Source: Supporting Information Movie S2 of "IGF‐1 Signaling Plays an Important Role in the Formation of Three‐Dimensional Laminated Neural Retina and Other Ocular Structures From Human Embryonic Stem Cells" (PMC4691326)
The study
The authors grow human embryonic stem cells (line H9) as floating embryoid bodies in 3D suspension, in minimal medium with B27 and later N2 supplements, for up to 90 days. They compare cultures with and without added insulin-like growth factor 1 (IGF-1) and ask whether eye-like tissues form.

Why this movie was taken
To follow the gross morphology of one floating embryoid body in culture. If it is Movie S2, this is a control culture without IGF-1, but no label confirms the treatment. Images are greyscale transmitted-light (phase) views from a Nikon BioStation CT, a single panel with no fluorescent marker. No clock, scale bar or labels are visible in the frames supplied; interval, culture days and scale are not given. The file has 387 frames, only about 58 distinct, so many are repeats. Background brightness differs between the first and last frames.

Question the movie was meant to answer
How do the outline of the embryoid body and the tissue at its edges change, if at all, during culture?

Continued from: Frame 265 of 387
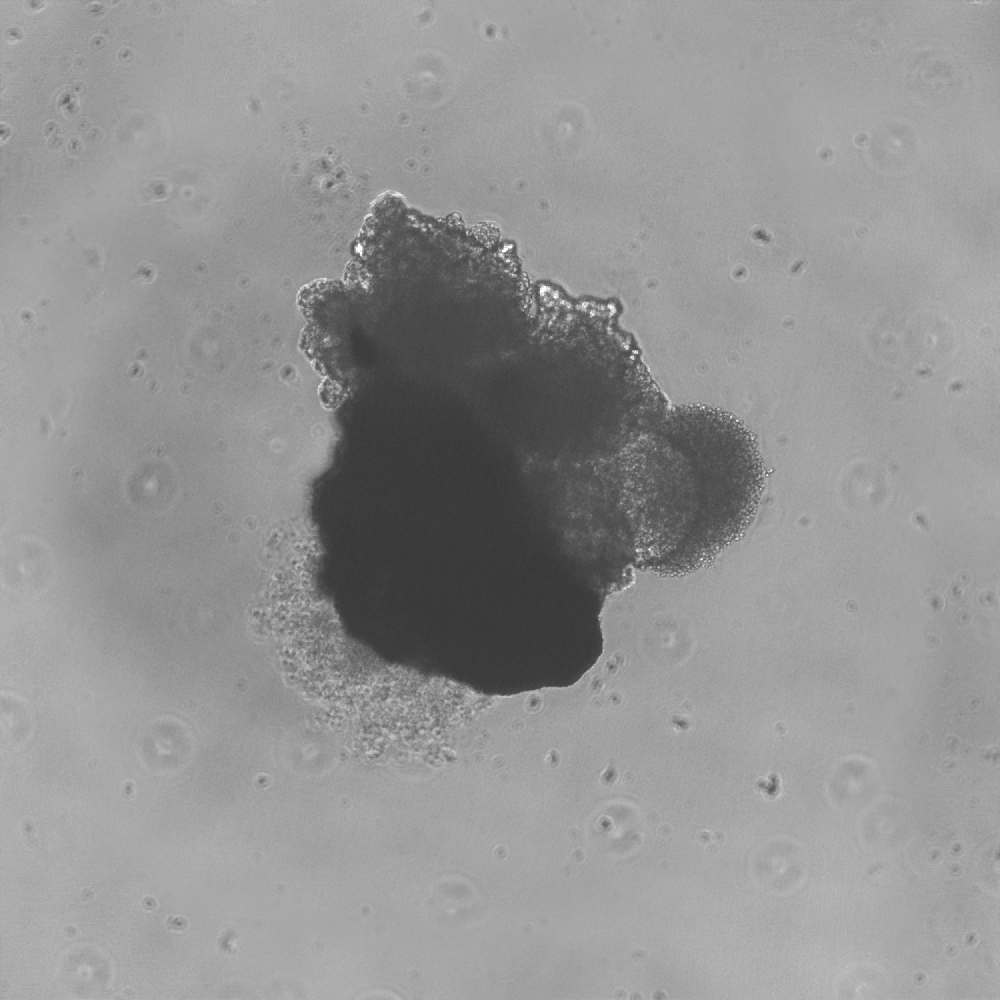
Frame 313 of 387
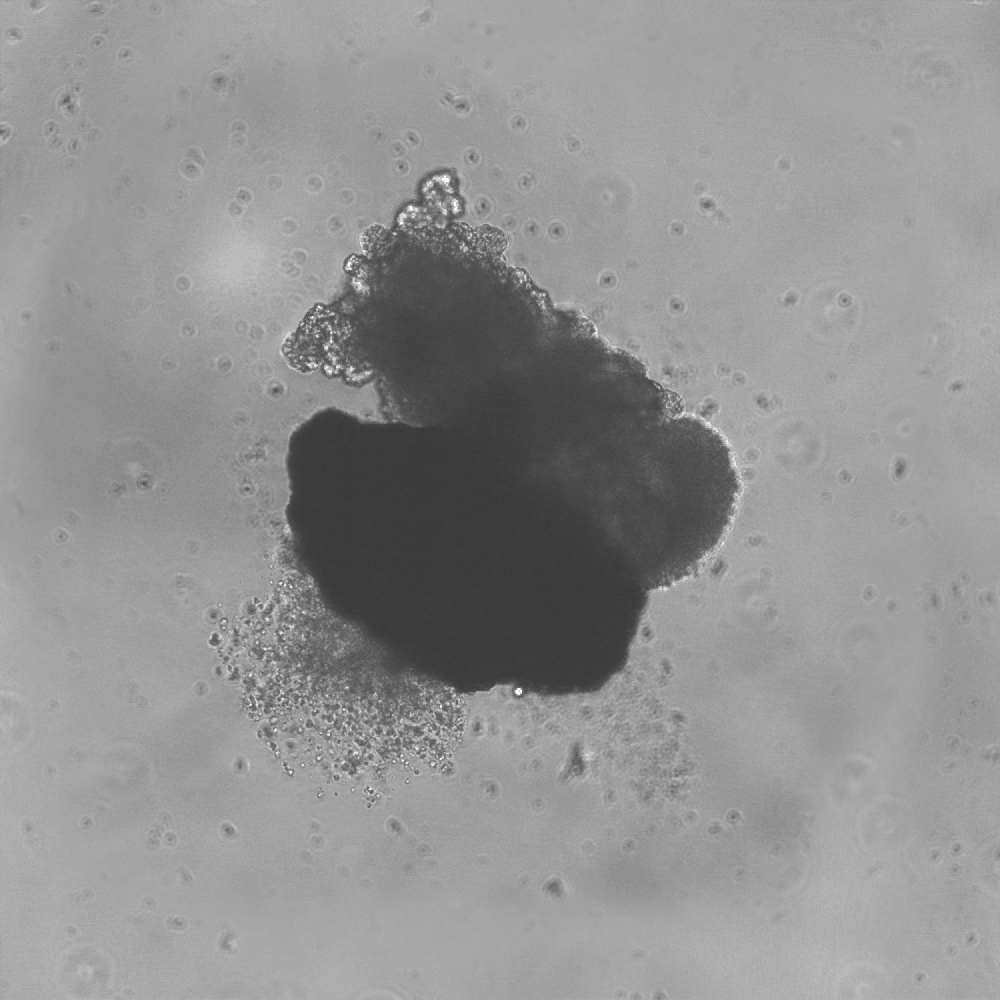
The embryoid body forms more rounded buds on its upper lobe, rolls back to roughly its former face and goes on shedding cells. Before the roll its main lobes hold their shape, one bud on the upper lobe swells into a clear ball, and loose cells gather beside that lobe. Then, in one step, the core broadens, its cleft with the upper lobe reopens and the dome's crescent vanishes, leaving an almost evenly dense, smooth-edged lobe. The crescent therefore depended on viewing angle; overlapping lobes could explain it, so it is weak evidence for a cyst or thick wall.

The collar beside the core survives this second roll, so its cells are probably held by adhesion or matrix. Its small separate bodies are sharp again over about the same area as before the first roll, which supports defocus rather than loss; a diffuse denser zone lies against the core, but the compact patch has not clearly returned. A new patch of loose cells then collects beyond the core's opposite lower flank, probably shed or settled dying cells.

Seen again from the earlier side, the upper lobe has larger granular balls on both flanks of its tip, and the tip itself is a broad, clear-celled projection with a continuous border. Local budding or swelling has therefore continued although the whole body shows no clear net growth. Epithelial budding and ballooning of dying cell clusters both remain possible.

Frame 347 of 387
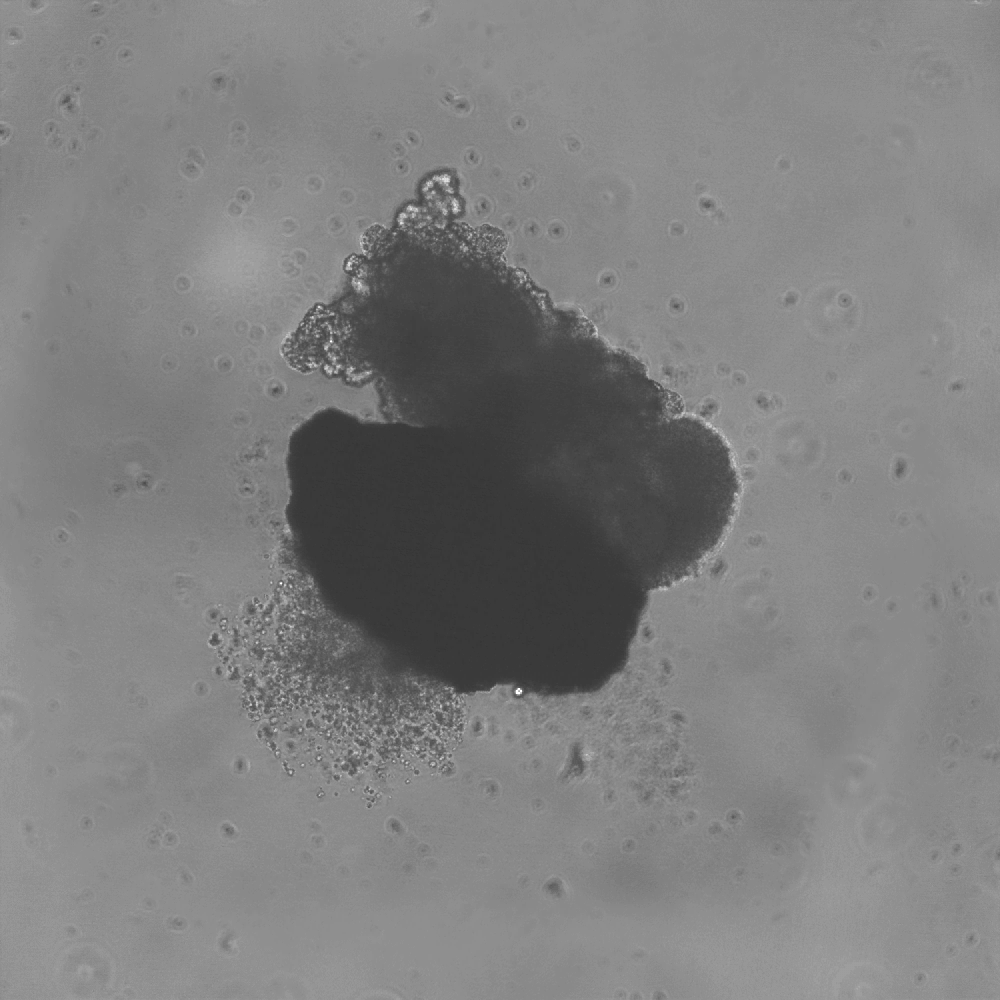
The embryoid body shows no biological change here. Its core, upper lobe, dome and clump of separate cells keep the same outlines, and even the free-floating cells around them stay exactly in place. Unattached cells would be expected to drift at least slightly in medium, so this is most likely one view held on screen rather than living tissue at rest, and it says nothing about whether growth or shedding has stopped. The lobes and dome look darker only because the whole image dims, so they have not become denser or pigmented.

The last recorded state is therefore still a dense core with a beaded upper lobe, a smooth-edged cellular dome and a loosened clump, probably of dying or poorly attached cells, where the lower bud was. No cup-like or clearly layered eye structure is evident at its edges, although the opaque core could hide internal organisation and no marker reports cell identity.

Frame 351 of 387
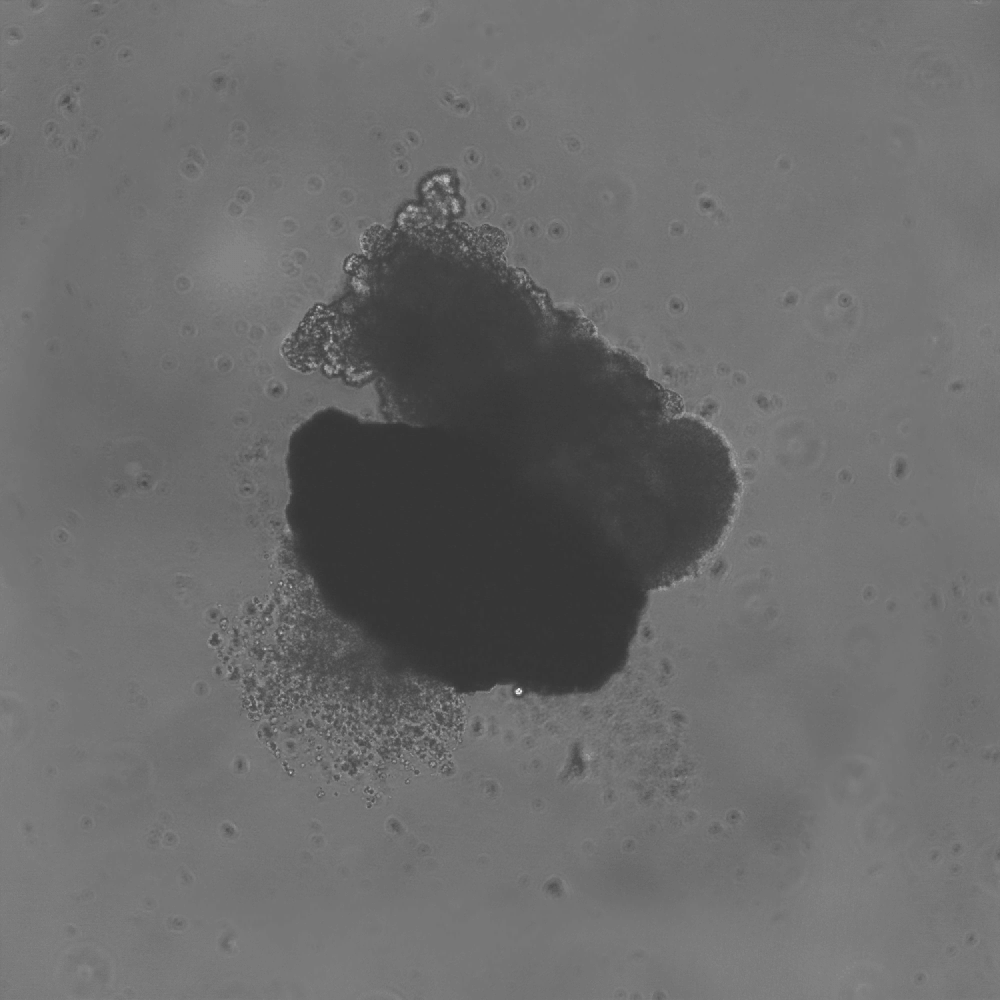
The embryoid body shows no change in its tissues here. The beaded upper lobe, smooth-edged dome, dense core and clump of separate cells keep their outlines, and even the unattached cells in the medium hold their exact positions. This supports the earlier reading that a single recorded view is being held, so the stillness cannot be taken as a stop in growth, shedding or cell death. The dome and lobes seem to merge further with the core only because the whole view is fading, surrounding medium included; this is not thickening, compaction or pigment formation.

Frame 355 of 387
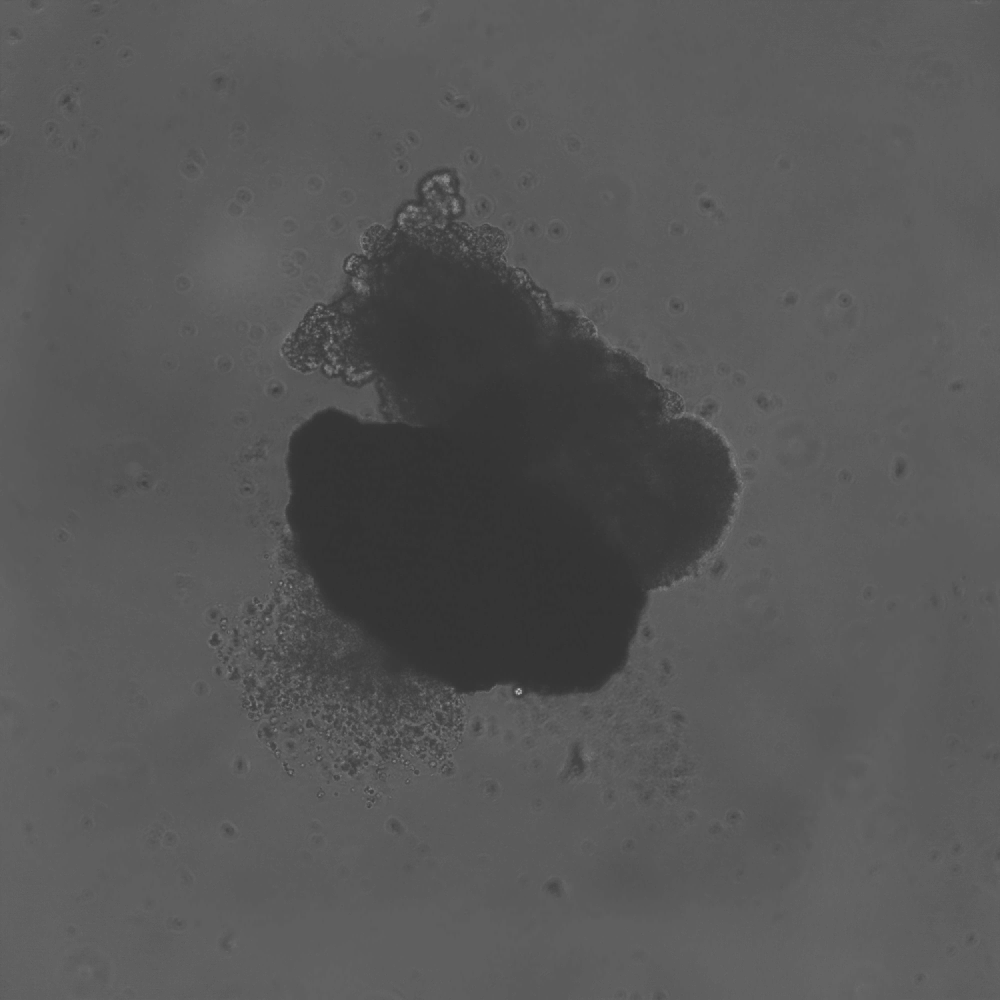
The embryoid body again shows no biological change. Its beaded upper lobe, smooth-edged dome, dense core and clump of separate cells keep exactly the same outlines, and the unattached cells in the medium have not drifted, so this is still most likely one recorded view being held while it fades. The interval therefore adds no evidence about growth, shedding or cell death.

The fading makes the dome nearly as dark as the core and hides the faint cells beyond the core's lower flank, but the surrounding medium dims too, so neither tissue thickening nor cell clearance should be inferred. The state last recorded stands: a refractile tip and rounded, granular buds on the upper lobe, which may be epithelium or swelling cell clusters, a compact margin on the dome, and a loosened clump around the last visible position of the lower bud, with no recognisable eye-like structure at the edges.

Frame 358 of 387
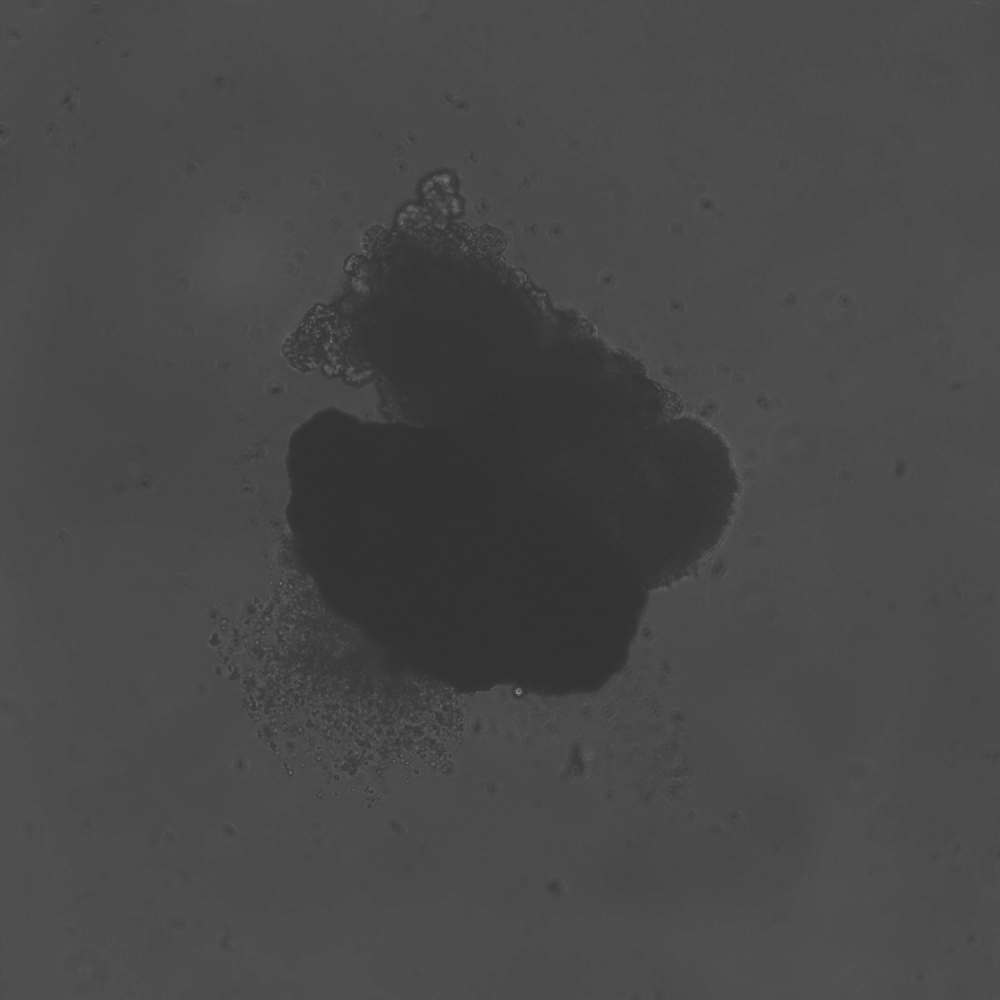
The embryoid body shows no biological change over this interval. Its beaded upper lobe, smooth-edged dome, opaque core and loosened clump of separate cells keep the same outlines, and the unattached cells in the medium have not drifted, so this still looks like one recorded view fading out. It therefore cannot tell us whether cells are still dividing, dying or detaching.

Tissue and medium now differ so little in brightness that the dome and the upper lobe's interior almost merge with the core, and many loose cells are barely visible. Neither compaction, pigment formation nor clearance of shed cells should be inferred. The upper lobe's tip and side bud remain the easiest tissue to see, because their rounded, granular buds still refract light strongly; that reflects their existing texture, not a new response.

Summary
The embryoid body is a self-organising aggregate that first grows, then nearly stops enlarging while its edges go on budding and shedding cells around an opaque core. In such medium, neuroepithelium commonly forms, but no marker here identifies it. With no clock, I give times as frame numbers; the file holds 40 separate views.

At frame 1 the core carries a ragged upper lobe, a translucent dome and an even-rimmed lower bud. By frame 97 the body's projected area has risen by about 60–70%, and the upper lobe is scalloped, consistent with proliferation and folding. Afterwards its area changes little. Between frames 121 and 169 a collar of separate cells builds around the lower bud, whose wall stays smooth beneath it for much of that time. The collar opens into separate bodies near frame 193 and spreads widely by frame 257. Meanwhile the upper lobe's tip lengthens and round buds appear on its margin (frames 209–313). The body changes orientation abruptly several times, most clearly at frames 33, 65, 121 and 265, and rolls back at frame 297. After frame 313 one view is held and then faded, so it adds no biology.

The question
The outline changes from a smaller, simpler body (frame 1) to a larger, multilobed one (frame 97), and then changes mainly at its edges. Rolls and tilts make single jumps unreadable, but growth also shows between them: about 16% over frames 1–25, 16% over frames 33–57 and 8% over frames 65–89, against no more than about 3% in any later steady stretch. Projected area cannot show thickening, so growth in depth may have continued. Late edge changes are a refractile, budding upper lobe, a smooth-edged dome, and a spreading cell collar that hides the lower bud (frames 217, 257 and 313). No recognisable cup-like eye structure persists at the edges, but the core is opaque and markers are absent. Two other bodies filmed in the same study behave differently: one more than doubles its projected area as a translucent dome expands, and the other contracts. None carries a treatment label, so the films alone cannot show an IGF-1 effect.

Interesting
First, enlargement slows sharply while local budding and shedding continue (frames 97–313). Supply to the interior may limit growth, or cell loss may balance division. I am fairly confident in the slowing of projected area, not in its cause. EdU and caspase labelling with a hypoxia probe, plus three-dimensional volume, would test it.

Second, the collar stays beside the lower bud through rolls and probable medium changes (frames 145–313), although its cells look separate and the bud's wall was still smooth beneath it (frames 137–153, and partly at frames 193–217). The bud may extrude cells rather than disintegrate, and matrix, released DNA or residual junctions could hold them. I am fairly sure they are held, but not where they came from. Live labelling of the bud, then laminin, fibronectin and DNA staining with DNase treatment, could tell.

Third, the upper lobe's tip lengthens into a refractile projection, and round granular buds swell beside it (frames 217, 233, 257 and 313). They persist after the body rolls away and back, so tilt alone does not explain them. They could be folding epithelium, perhaps even choroid plexus-like, or dying cell clusters ballooning outward. My confidence in the outgrowth is moderate, in its identity low. Three-dimensional live imaging, caspase labelling, and transthyretin and tight-junction staining would separate these.

